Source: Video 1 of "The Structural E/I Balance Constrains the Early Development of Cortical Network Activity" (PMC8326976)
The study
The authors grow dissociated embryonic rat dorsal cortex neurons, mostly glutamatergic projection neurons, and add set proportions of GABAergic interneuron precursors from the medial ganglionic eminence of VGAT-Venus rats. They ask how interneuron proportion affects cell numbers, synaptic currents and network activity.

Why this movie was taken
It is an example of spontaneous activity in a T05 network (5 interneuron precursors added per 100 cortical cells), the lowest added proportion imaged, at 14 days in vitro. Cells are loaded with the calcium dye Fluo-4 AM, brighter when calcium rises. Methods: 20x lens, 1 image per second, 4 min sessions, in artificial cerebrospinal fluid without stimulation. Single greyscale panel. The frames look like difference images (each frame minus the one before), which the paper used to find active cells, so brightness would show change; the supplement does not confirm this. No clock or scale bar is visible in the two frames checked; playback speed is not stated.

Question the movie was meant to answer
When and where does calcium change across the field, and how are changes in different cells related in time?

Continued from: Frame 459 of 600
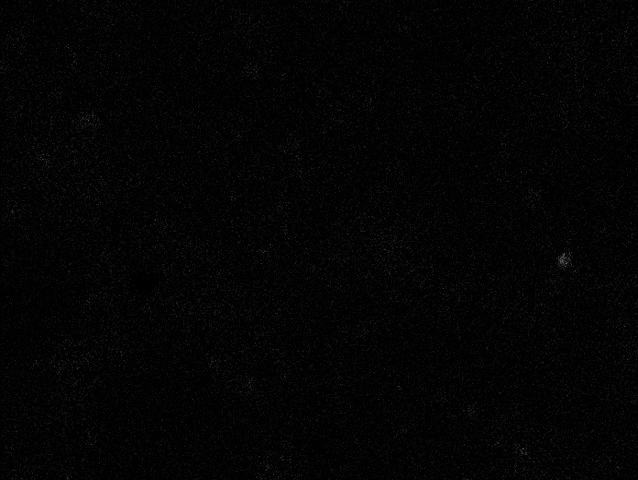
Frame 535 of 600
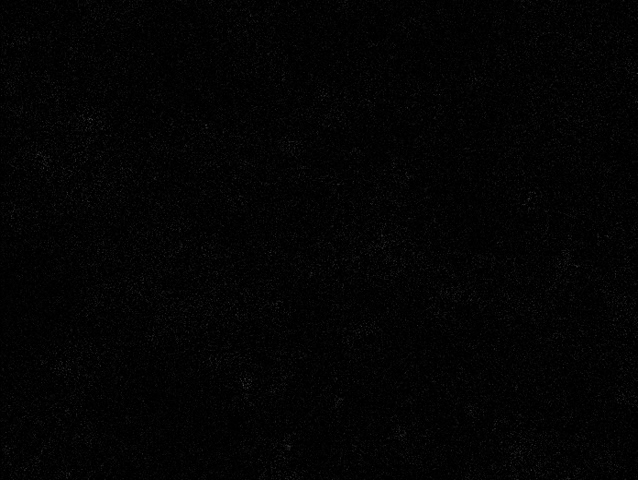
The network stays out of a shared burst while single cells remain active. The top cell and the cell toward the right edge rise strongly together early on, then mostly take turns, with one weaker pairing late. The right cell's touching neighbour also fires once on its own. The left cell's dark hole has refilled, so its calcium decline is over.

A round cell above the right cell has the largest single-cell rise of this stretch. It climbs over about three seconds, stays near its steepest for two images and tails off over several more. The network bursts did not recruit it, and its slow course resembles that of the left cell, so it is probably another glial cell rather than a neuron joining the sparse firing. Neither partner rises at its onset.

At the same time a wide, diffuse patch with a dark twin behind it crosses the whole field from right to left in about seven seconds. This is a drifting, out-of-focus object and not a glial or cluster response.

By the end only near-noise traces remain. About 68 seconds have passed since the fourth burst began, and no burst or dark aftermath is seen. This exceeds all earlier intervals, so simple recovery probably does not set burst timing; a chance convergence of inputs may be missing.

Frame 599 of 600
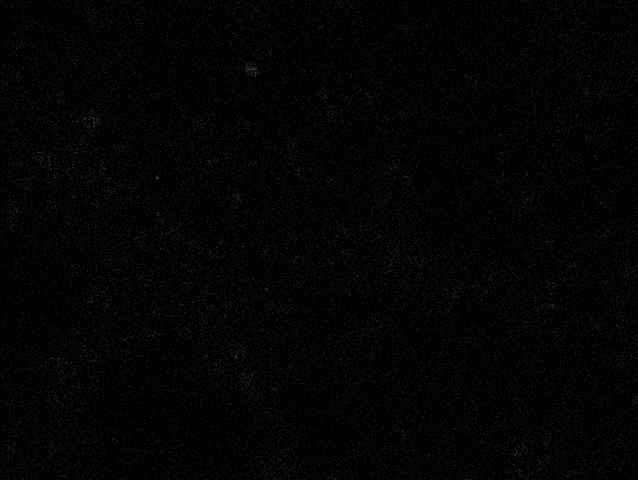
The network ends the recording without another shared burst, while a few neurons still gain calcium on their own. The top cell and the cell toward the right edge each fire many times. They rise together about three times but otherwise alone, including strong solo rises in the right cell and a last solo rise in the top cell. Since the fourth burst their joint rises have been about as frequent as chance would give, whereas before it they were nearly twice as frequent, although each cell fires about as often as before. Whatever input or path linked them has probably weakened.

The slow cell above the right cell now shows a faint dark hole, about 16 to 20 seconds after its peak, and then refills. Calcium held up that long and then cleared once, as in the left cell, which again suggests glia.

About 94 seconds have passed since the fourth burst began, roughly twice the longest earlier interval. Cells can still fire, so the silence is not a general loss of excitability. Weaker synaptic drive, which the looser pairing would also fit, stronger inhibition or a missing chance convergence could explain it.

The network thus alternates between four whole-field bursts, irregularly spaced, and sparse single-cell activity. This movie alone cannot say how the added interneurons shape that pattern.

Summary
Cultured cortical neurons excite one another through recurrent, mostly glutamatergic synapses. Firing admits calcium, which Fluo-4 reports; brightness here shows calcium rises between images, and dark holes show falls. The movie holds about 240 images, matching one per second for 4 min.

The network alternates between sparse firing in a few neurons and four shared bursts, at about 31, 65, 113 and 146 s (frames 78, 163, 283 and 365). In each, cell bodies, clusters and neurites gain calcium within one image interval. Cell bodies then keep filling while neurites stop: nearly all after the first burst, a minority after the second, many after the third and none visibly after the fourth. Calcium then falls across the field, and half the cell bodies finish their visible decline about 5 s after onset, or 7 to 8 s after the longer first burst.

Between bursts, two distant neurons, one near the top and one toward the right edge, fire throughout, often together (frames 25, 218 and 363). After the fourth burst no other follows for about 94 s, although single cells still fire at the end (frame 599).

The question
The movie answers this partly. It clearly shows two patterns: field-wide rises that are synchronous at one-second sampling (frames 78, 163, 283 and 365), and local rises in single cells or pairs (frames 25, 155, 250, 278, 363, 470 and 558). Bursts are irregular, about 34, 48 and 33 s apart, then absent.

It does not show who leads or how bursts start. The linked pair rises just before the fourth burst (frame 363), but it fires together so often that this is weak evidence. Subtraction hides absolute and slowly drifting calcium, and interneurons cannot be identified. This movie alone, without comparing cultures, cannot show what the added interneurons do.

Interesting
1. The two distant neurons rise together nearly twice as often as chance before the fourth burst (22 joint images against about 12 expected), but at chance after it (10 against 10), although each fires as often as before. The loss of shared bursts thus coincides with looser pairing, as weaker shared synaptic drive would give. The early pairing is fairly sure; the cause, from one pair in one recording, is a guess. Paired patch recording with fast imaging would test it.

2. Somata outlast neurites in filling and clearing, with round late cores and occasional rings (frames 80, 285 and 365). In cultured hippocampal neurons calcium rises in dendrites first and in the nucleus last (PMC9795003), so the late core may be the nucleus, where calcium could influence gene expression. The order is fairly sure, the nuclear explanation tentative. Confocal imaging with nuclear and cytoplasmic sensors would test it.

3. Some signals look glial. A ragged site below centre rises as neurons decline after all four bursts (frames 83, 168, 290 and 368). Two round cells, little or not recruited by bursts, rise over several seconds and turn dark only about 14 to 20 s later (frames 418 and 500). That is far slower than the neurons and close to astrocyte events of about 25 s seen with Fluo-4 in rat cortex (PMC387267). Dendrites remain possible for the first site. An astrocyte marker, with blockers of glutamate receptors or spiking, would test it.

